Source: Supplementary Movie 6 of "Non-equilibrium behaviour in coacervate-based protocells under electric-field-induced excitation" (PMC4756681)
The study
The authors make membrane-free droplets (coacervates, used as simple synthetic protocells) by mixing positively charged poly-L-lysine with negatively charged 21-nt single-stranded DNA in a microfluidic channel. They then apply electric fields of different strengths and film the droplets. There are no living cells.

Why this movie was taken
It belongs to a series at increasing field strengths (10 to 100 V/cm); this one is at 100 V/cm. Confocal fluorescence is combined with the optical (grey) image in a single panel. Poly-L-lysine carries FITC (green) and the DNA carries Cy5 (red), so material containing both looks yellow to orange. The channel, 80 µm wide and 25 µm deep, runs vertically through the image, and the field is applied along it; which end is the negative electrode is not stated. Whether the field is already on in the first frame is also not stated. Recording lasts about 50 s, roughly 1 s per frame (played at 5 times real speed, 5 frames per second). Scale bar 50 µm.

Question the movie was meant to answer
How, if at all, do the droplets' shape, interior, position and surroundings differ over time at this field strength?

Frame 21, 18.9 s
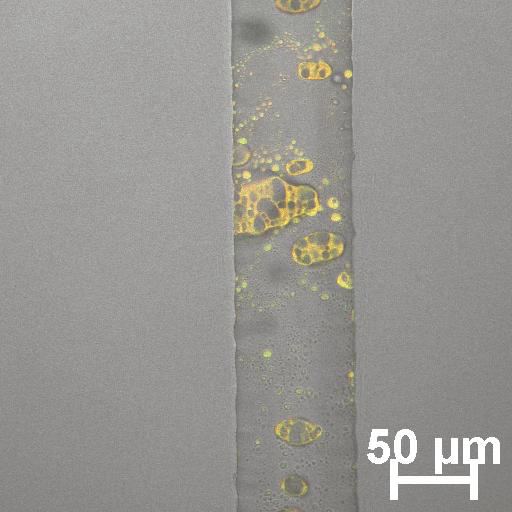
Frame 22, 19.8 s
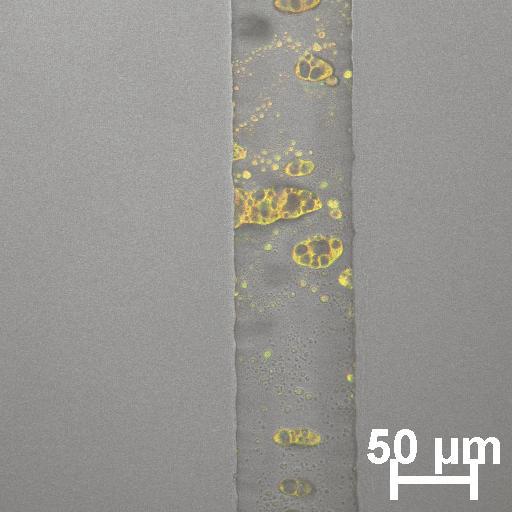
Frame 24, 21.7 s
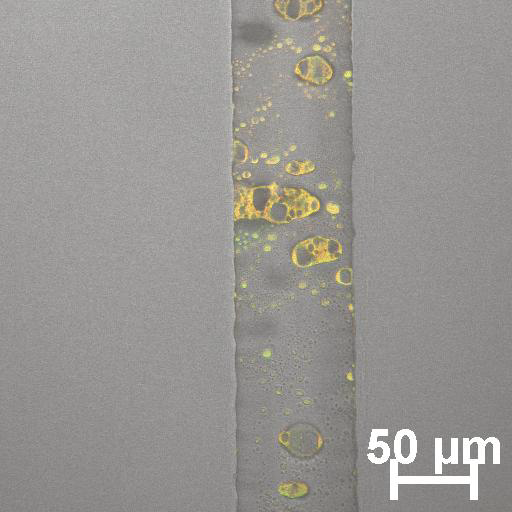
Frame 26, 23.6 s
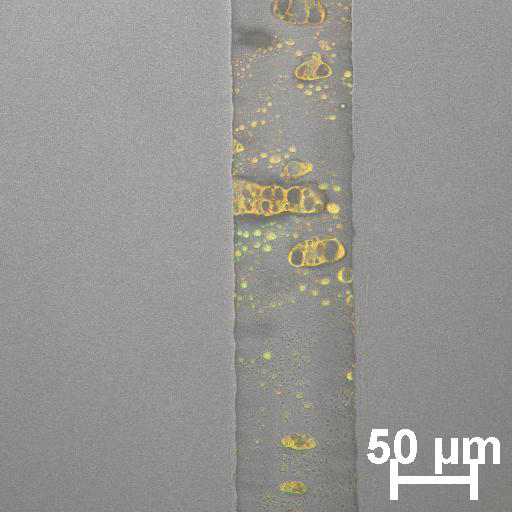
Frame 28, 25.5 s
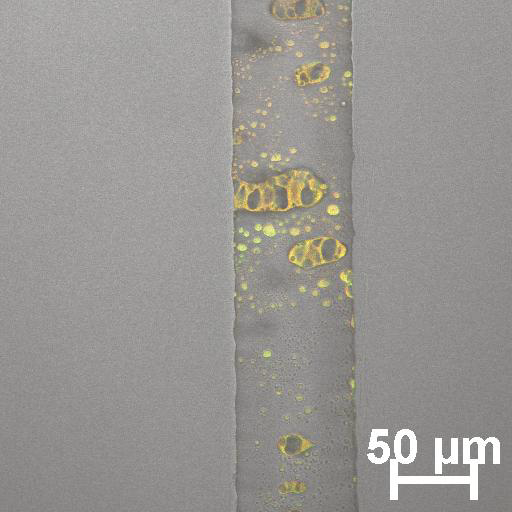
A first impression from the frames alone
Poly-L-lysine-rich beads appear in the footprint the wall-bound droplet has vacated. Seen: the trailing contact edge of the wall-bound droplet retreats by roughly 30 µm over the run. From about 20.8 s the beads with the highest FITC relative to Cy5 appear in the near-wall strip that the droplet covered until about 15-17 s. They grow there, hollow and refill, then stay to 50 s. Inference: this gives an alternative to separation in free solution. Poly-L-lysine could adsorb to a negatively charged wall or floor, stay behind as an enriched film when the droplet recedes, then dewet or condense into beads. The field would then only need to move the droplet. Field-driven fractionation of polymers remains possible and the two could act together.

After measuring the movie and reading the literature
Polylysine-rich beads behind a droplet: probably ejected material
In one movie, unusually polylysine-rich beads appear by the wall where a droplet has just withdrawn, but they come up to about 12 seconds late and the same withdrawal at a weaker field left none, so they are more likely the ejected beads the authors already describe than a film left on the wall.

Decisive tests of the residue idea, such as depth images, coated walls or reversed polarity, cannot be run on these files. What follows rests on one retreat here and one in another movie.

The wall-bound droplet withdraws about 35 µm, and from about frame 23 polylysine-rich beads appear on the bared ground, grow and stay. When young, those near the left wall are the greenest in the channel even among equally bright beads: +0.103 over the droplet baseline, against +0.002 to +0.058 in four other zones. That supports the first reader's description. The distinction fades: by the end 6 of 10 footprint beads are enriched, as are 19 of 23 further down, and the two strongest lie by the wall.

The adsorbed-film explanation fares worse. Ground bared at frames 11-14 stays nearly dark for 9-12 s, then gains beads nearly together with ground bared at frame 21. The beads' signal grows about fourfold after they appear, suggesting material still arriving. At 70 V/cm a similar 33 µm retreat of the wall droplet leaves no beads; green ones lie on its advancing side instead. So beads follow retreat in 1 of 2 cases. The channel was also treated to limit adsorption, although the paper says droplets adhere to the wall.

Ejection fits better. The authors report ejected particles about 40% richer in polylysine relative to DNA than the parent, and an arrow in Supplementary Fig. 2f marks what appear to be these very beads as ejected. Material shed below a rising droplet would land where the droplet had been.

Several results go against a plain ejection account. It does not predict why beads by the left wall are greenest. I first thought they were simply the youngest, but beads of the same age window and height on the right show almost no excess. A weak glow in the bared strip before the beads appear might be a film, stray light or early beads. Polylysine was supplied from the left and DNA from the right, so a side difference in the bath is possible, yet no such difference shows lower down.

In sum: a real but single event, apparently already pictured in the source paper; residue as the cause is not supported but not excluded; the left-wall enrichment is seen and unexplained.

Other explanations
1. Adsorbed polylysine film that later beads up (first reader): about 12% as main cause. For: overlap in space, highest early enrichment, weak signal in the strip, adherent droplets. Against: delay and near-synchronous onset, no beads after the 70 V/cm retreat (0 of 1), fourfold signal growth, PVP pre-treatment against adsorption. A film too thin to see, slow to bead, with DNA added later from the bath, is not excluded.
2. Ejection plus capture near the left wall, or a polylysine-richer bath on that side: about 15%. Fig. 1a feeds polylysine from the left reservoir and DNA from the right, though image orientation is inferred from the electrode arrow. Against a general side bias: below y 262 left and right do not differ (0.538 and 0.527, p=0.23).
3. Optical or compression artefact: about 3%. The frame gradient explains much of the top-to-bottom trend, and dim beads read too green, but brightness matching leaves the left-right difference.
4. Simple electrophoretic sorting toward one electrode does not alone explain green beads on the upper side at 50-70 V/cm and on the lower side here; not given a separate probability.

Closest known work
PMC4756681 (source, opened): nearest known. Same kind of polylysine-rich beads at the same place, explained as ejection. Left over: their overlap with the vacated footprint, the delay, and the stronger early enrichment near the left wall.
PMC9372540 (opened, selected passages): electric-field transport of stabilised coacervate droplets in PVP-treated wells; no trailing polycation beads in the passages read. It cites Yin et al. 2018 (Soft Matter) on field-induced circulation and vacuolization, which I did not open.
PMC10275875 (abstract opening only): vacuoles popping in DNA droplets; no field or polycation.
PMC5040479 (abstract opening only): film dewetting physics, different system.
Targeted searches found no report of coacervate residue beading on glass; the search covers titles and abstracts only.

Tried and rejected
Area segmentation merged footprint beads; replaced by peaks in averaged frames. Automatic outlines merged beads with the droplet in frames 29-33, so profiles and a kymograph were used. Backward tracking jumped between beads; no drift speed claimed. The 'wetted in any movie' map flags beads as wetted ground; only its 'never' class was used, and 'never' covers only the five movies analysed. In a check, rows 234, 238, 254 and 258 are threshold artefacts; row 242 was still dim (about 4) until frame 20 and rose at frame 23; row 222 rose at frame 29. Unmatched bead colours overstated early enrichment of dim beads; the late-birth explanation built on them was dropped after a check. The newborn-bead comparison returned no usable footprint sample.

